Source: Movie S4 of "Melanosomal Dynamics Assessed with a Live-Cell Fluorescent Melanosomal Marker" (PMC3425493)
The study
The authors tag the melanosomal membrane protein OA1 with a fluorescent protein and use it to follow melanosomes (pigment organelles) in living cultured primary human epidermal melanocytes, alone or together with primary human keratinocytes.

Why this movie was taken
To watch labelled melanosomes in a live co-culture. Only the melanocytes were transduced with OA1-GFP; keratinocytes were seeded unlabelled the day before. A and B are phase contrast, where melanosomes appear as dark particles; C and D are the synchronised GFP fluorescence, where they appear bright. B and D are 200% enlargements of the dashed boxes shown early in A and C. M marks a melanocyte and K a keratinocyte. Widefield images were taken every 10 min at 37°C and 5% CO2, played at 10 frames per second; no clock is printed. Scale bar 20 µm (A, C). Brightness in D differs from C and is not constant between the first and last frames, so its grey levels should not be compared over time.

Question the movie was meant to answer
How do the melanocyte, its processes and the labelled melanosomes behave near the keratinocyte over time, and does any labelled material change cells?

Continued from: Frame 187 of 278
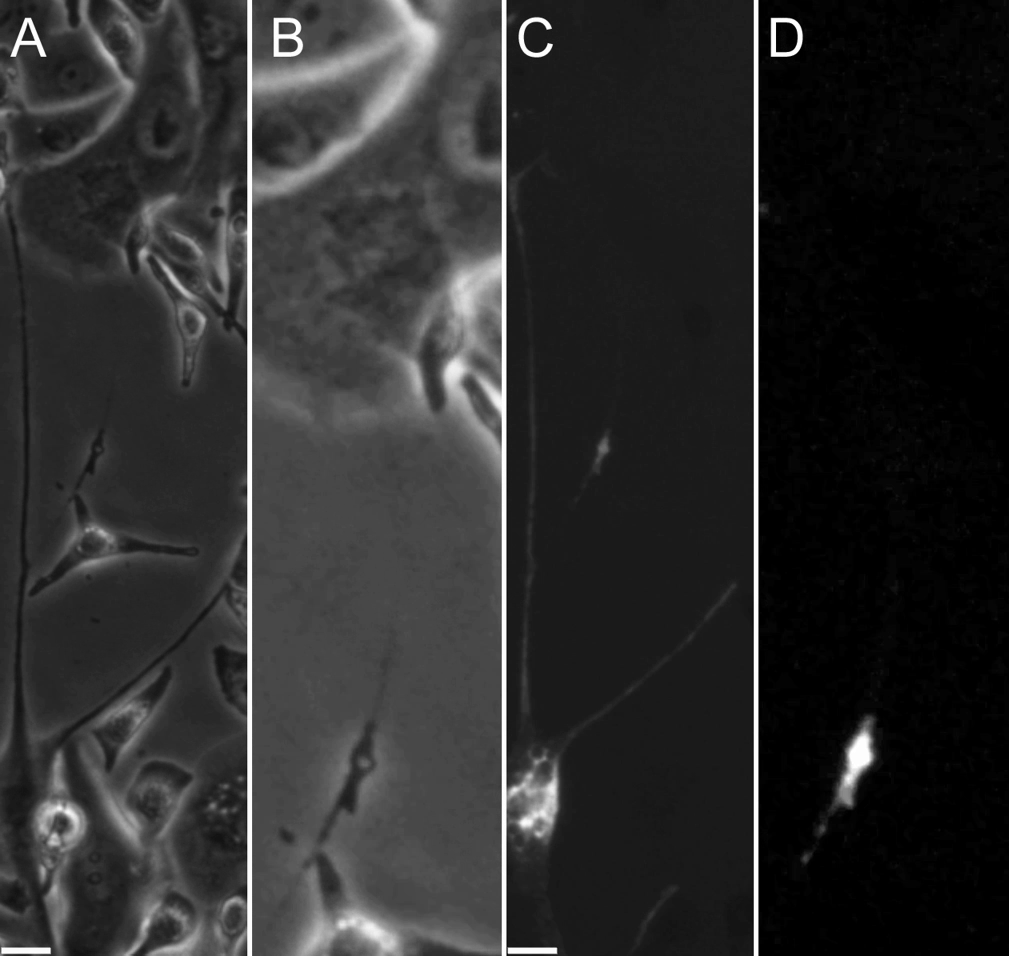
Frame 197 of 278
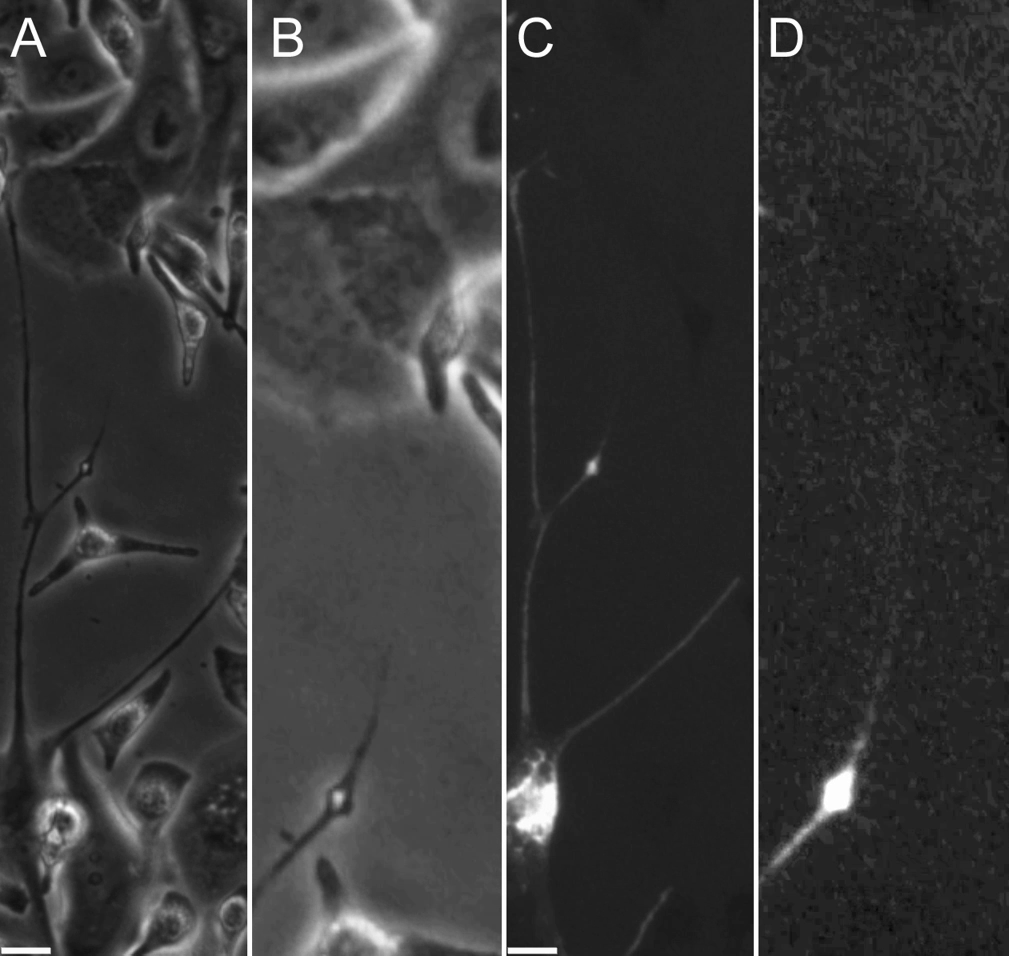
The stranded dendrite piece meets the melanocyte again, by way of its other long dendrite. Within about half an hour, a small spur grows on that dendrite's shaft facing the fragment, while the fragment's near end swings away from the three-armed cell. By about 70 minutes OA1-GFP bridges the gap in a Y, and phase contrast shows the same link. Filopodia probably made the contact; membrane fusion or close adhesion could both look continuous here, and a hidden tether may have guided it.

The junction carries force: the dendrite kinks about 4 µm toward the fragment, whose knob moves about 10 µm closer and tightens into a diamond with a thin tail still pointing toward K. The fragment was apparently cut off for many hours before this contact, so this is a reconnection rather than proof that it never separated. The bulk of its label appears headed back to the melanocyte rather than into K, although flow through the junction is not shown. K's patch regains a border, still without general label, and the replacement dendrite holds.

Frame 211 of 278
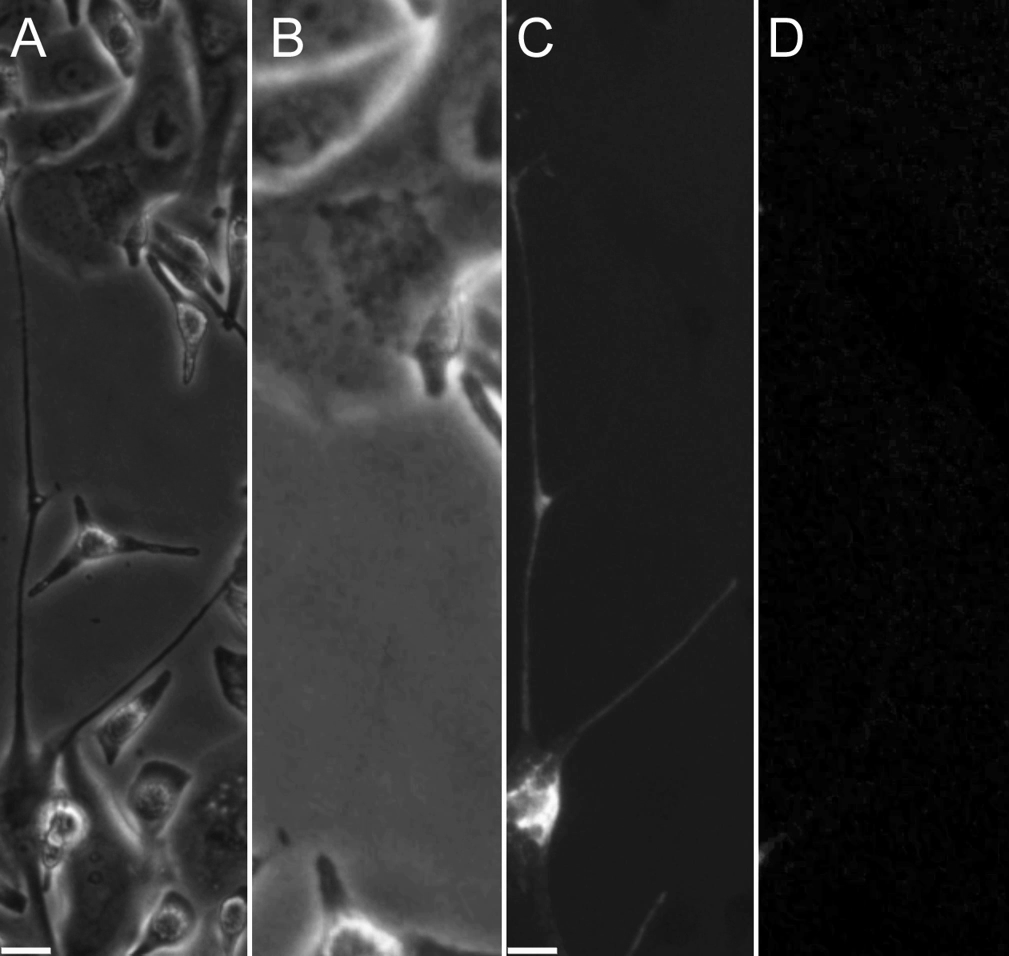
The melanocyte takes back the piece of dendrite it had lost. Over these 140 minutes the fragment's knob closes the roughly 30 µm to the other long dendrite, slowly for the first 50 minutes, fastest over the next 40, then creeping in until only a small triangular swelling remains on the shaft. Midway, the dendrite bends farther toward the knob, then largely springs back, so the two pull on each other, probably through actomyosin contraction and membrane tension.

The swelling's peak OA1-GFP falls as it spreads on the shaft, but its total signal relative to the body does not clearly drop. The fragment's label is therefore mostly kept as a package rather than dispersed into the dendrite. Its return to the melanocyte is well supported, while membrane fusion with mixing is not shown and close adhesion remains possible. The old tail withdraws, and a short spur or retraction fibre still points away from the swelling.

No labelled spot is detectable in K in the dark enlargement, which is almost empty because the fragment has left it. The replacement dendrite holds.

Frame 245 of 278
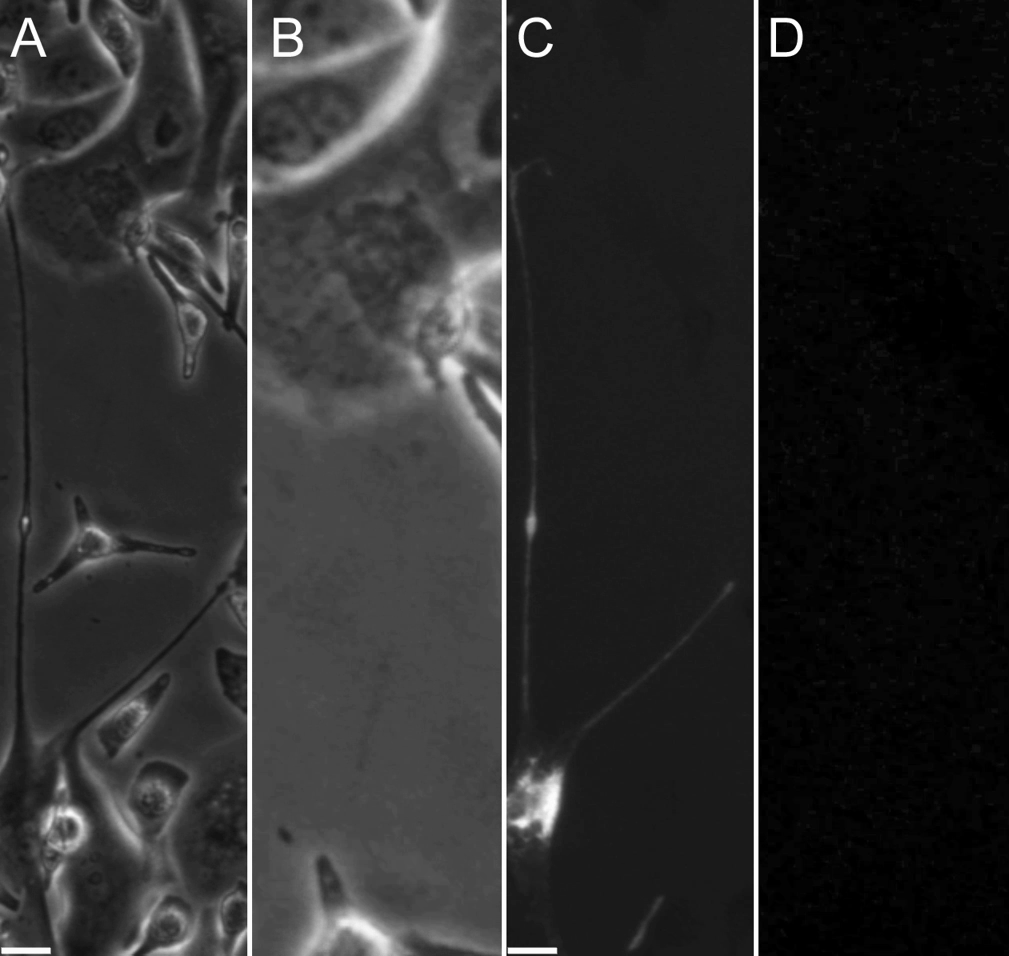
The melanocyte has made the recovered fragment part of its long dendrite and is slowly drawing it toward the body. Within about the first hour most of the dendrite's kink straightens, so the sideways pull has largely gone. The triangular swelling becomes a symmetrical spindle and, after hardly moving for about two hours, slides about 8 µm bodyward in the rest of these 5 h 40 min. That rate, about 2 µm/h, is far below typical motor-driven melanosome runs, suggesting slow movement of a membrane swelling or clustered cargo, perhaps drawn by shaft tension or a small retrograde bias.

This strengthens reincorporation, but the swelling remains distinct and keeps its OA1-GFP, so mixing with the dendrite is limited and fusion remains unproven. A small dark speck where the spur pointed stays behind without visible label, possibly a spur remnant or debris.

The replacement dendrite keeps its distal hold. The cell end against K becomes more rounded and granular, perhaps by retraction or blebbing, and K's patch border softens again. No labelled spot is detectable in K, but the enlargement is nearly black.

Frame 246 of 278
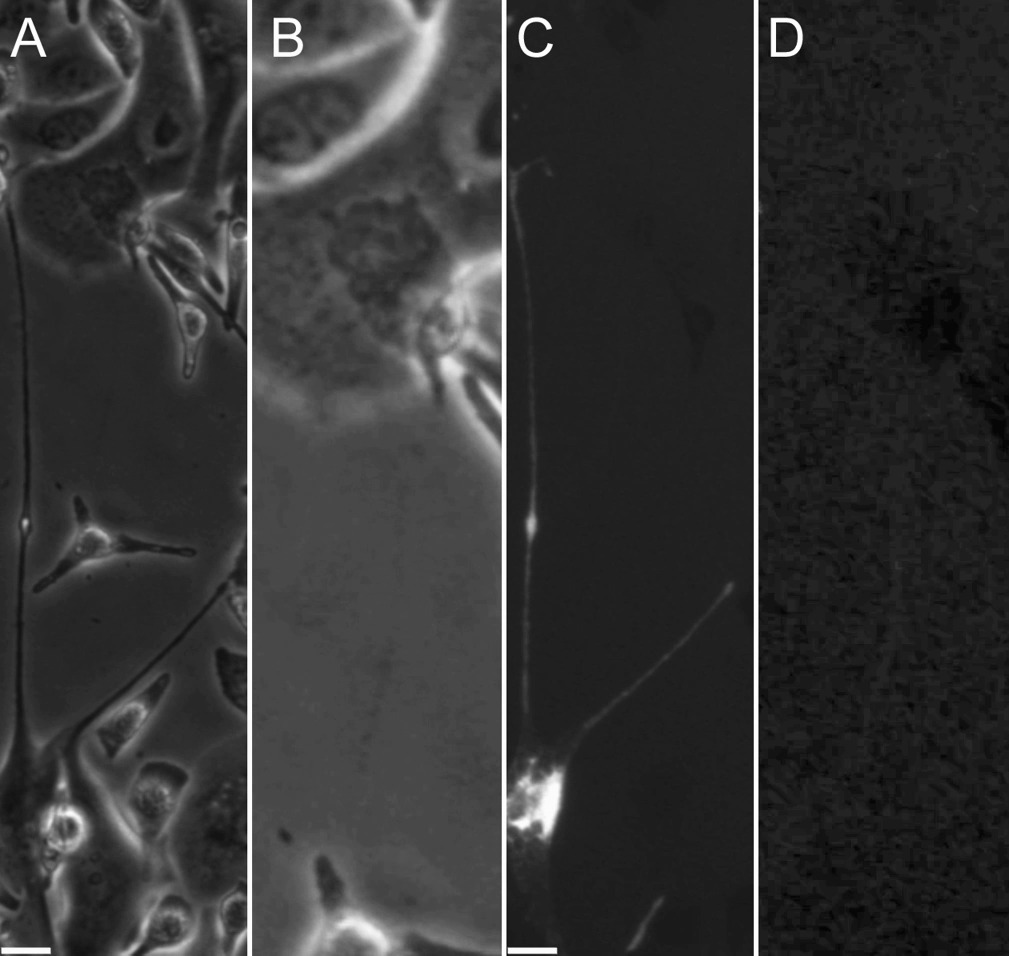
The melanocyte holds its arrangement over these 10 minutes: both long dendrites keep their course, and the spindle moves by less than about 1 µm, which fits its slow bodyward drift.

The brighter fluorescence display gives a somewhat better test for transfer. The rounded cell end against K and the small cell below it appear as dark silhouettes, probably because unlabelled cell bodies displace faintly fluorescent medium. K shows no convincing OA1-GFP spot, although weak signal could be lost in the noise. A faint spot beside K, also visible before, lines up with the distal side branch of the melanocyte's other dendrite, so it is probably the melanocyte's own material.

K's lobed patch is essentially unchanged. A short dark spike now shows beneath the neighbouring cell end, so that cell is still putting out or shifting small processes against K.

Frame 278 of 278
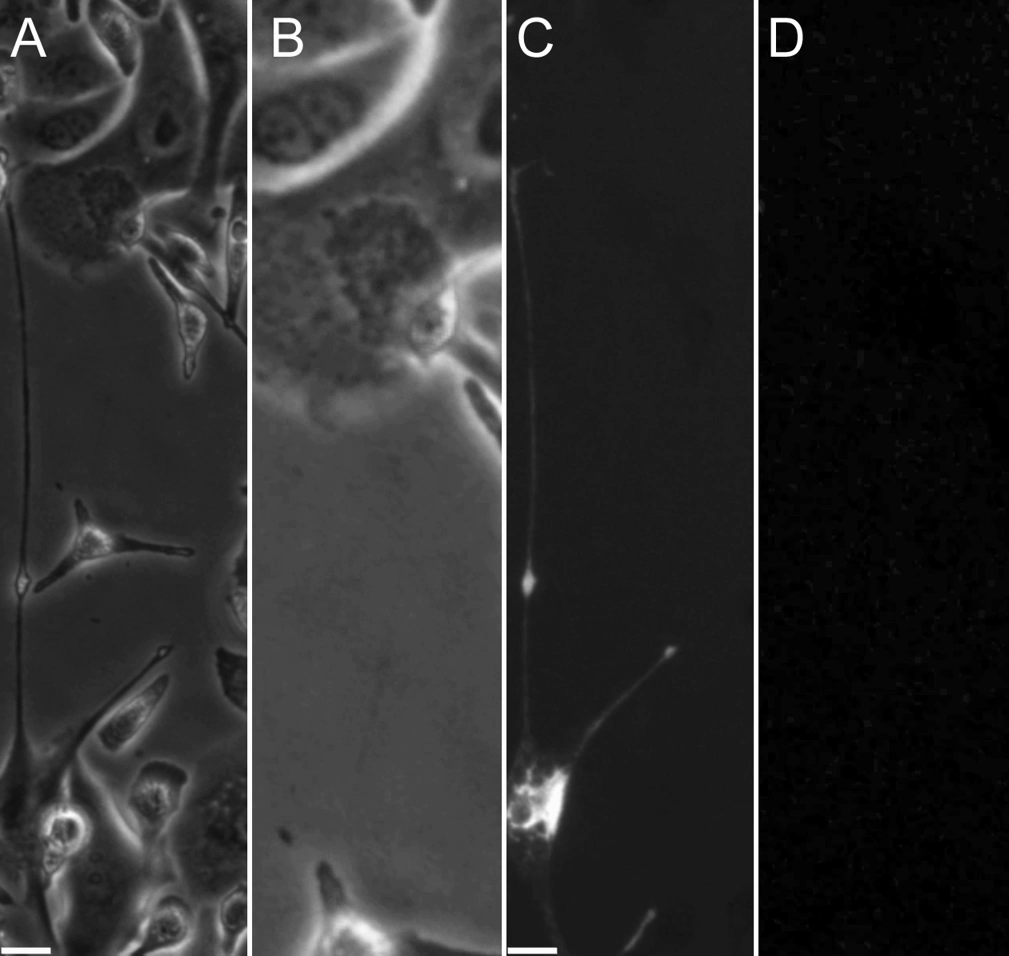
The melanocyte loses the distal hold of its replacement dendrite, so the stability inferred earlier lasted over a day but was not permanent. The tip holds beside the neighbouring cell for about four hours, then springs back 15 to 19 µm in a single 10-minute step and about 27 µm within 40 minutes, before creeping about 5 µm more. It ends in a small bulb brighter with OA1-GFP. An adhesion probably failed and stored tension, then actomyosin, pulled it in. That neighbour also reshapes around then and may have broken the contact.

On the other long dendrite, the spindle moves about 24 µm bodyward, at first near 2 µm/h, then roughly 8 to 9 µm/h in the last two hours. It speeds up about an hour before the tip lets go, so that release did not start it; rising contractility or retrograde transport could underlie both, though coincidence is possible. The spindle keeps its label and even gains relative to the body, while the shaft between them fades, so it is not dispersing.

K's patch sharpens without matching label, and the spike beneath the neighbouring cell end disappears. K ends with no detectable labelled spot, but the nearly black enlargement would hide dim material such as the spots left over K earlier.

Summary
A melanocyte explores a keratinocyte with a long dendrite whose tip turns over while its shaft stays stable, probably actin protrusions on a microtubule-supported core. OA1-GFP fills shaft and tip. For about 11 h the tip grips K's edge, first as a branched fork and by 5 h as a claw, beading and reforming its arms. One side process lasts only about 90 minutes and fails by 5 h; another starts near 9.5 h and becomes a replacement dendrite. The first dendrite thins near the three-armed cell from about 9 to 12 h and pulls apart; its last visible threads go by about 15 h, stranding a roughly 90 µm piece. As its claw withdraws, labelled spots stay behind over K, and one moves about 8 µm deeper between about 13 and 16 h. By 19 h the claw has condensed to a smooth wedge, its front loses K by 25 h, and from about 28 h it withdraws, starting with a fast recoil. At about 32 h it joins the melanocyte's other long dendrite, and by 35 h it is a swelling on that shaft. This spindle creeps bodyward until 46 h. The replacement dendrite loses its distal hold at about 45 h.

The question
The movie answers this partly. It clearly shows how the processes behave: contact with K (frames 1–66), thinning and severance (about 57–90), withdrawal (170–187) and return to the melanocyte (193–211). Most of the stranded label rejoins the melanocyte. A little does not: spots at the claw's tips separate from it, one of them (frames 81–99) matching a phase-dark granule that moves inward over K. Remnants stay about 20 µm inside K's margin until about frame 125, with no labelled link to the club. This is a good candidate for transfer of a labelled packet, but not proof, because widefield cannot tell inside K from on its surface and the spots finally fade into a darkening image. The spots in frames 5 and 31 were light leaking into the fluorescence image. Unlabelled transfer would also be missed: melanin inside keratinocytes has been reported to lack melanosome markers (PMC10379423). Single melanosomes are unresolved, and ten-minute sampling could miss brief events.

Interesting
First, labelled tips break off a withdrawing claw and one travels deeper over K, away from the melanocyte. K may be engulfing abandoned filopodium tips or carrying them on its surface. Separation and inward movement are clear; uptake is a guess. Confocal imaging with a K membrane marker and a surface quencher of the fluorescent tag would test it.

Second, the severed piece stays intact and changes shape for about 17 h without a visible link to a nucleus, and the other dendrite then recaptures it. Cytoplasts without nuclei can still polarise and migrate (PMC7500557), and cut neuronal dendrites in worms can reconnect and fuse (PMC8989329). Here mechanical coupling is convincing, but the swelling keeps its label, so fusion is open. Photoactivating a cytosolic protein in the piece and watching it enter the dendrite would decide.

Third, the spindle speeds bodyward in roughly the last two hours, beginning about an hour before the replacement dendrite recoils. The recoil therefore did not cause it. A cell-wide rise in contractility or retrograde transport is possible, but one coincidence is weak evidence. Faster imaging of more cells, with myosin II or dynein inhibited and a myosin activity sensor, would test it.

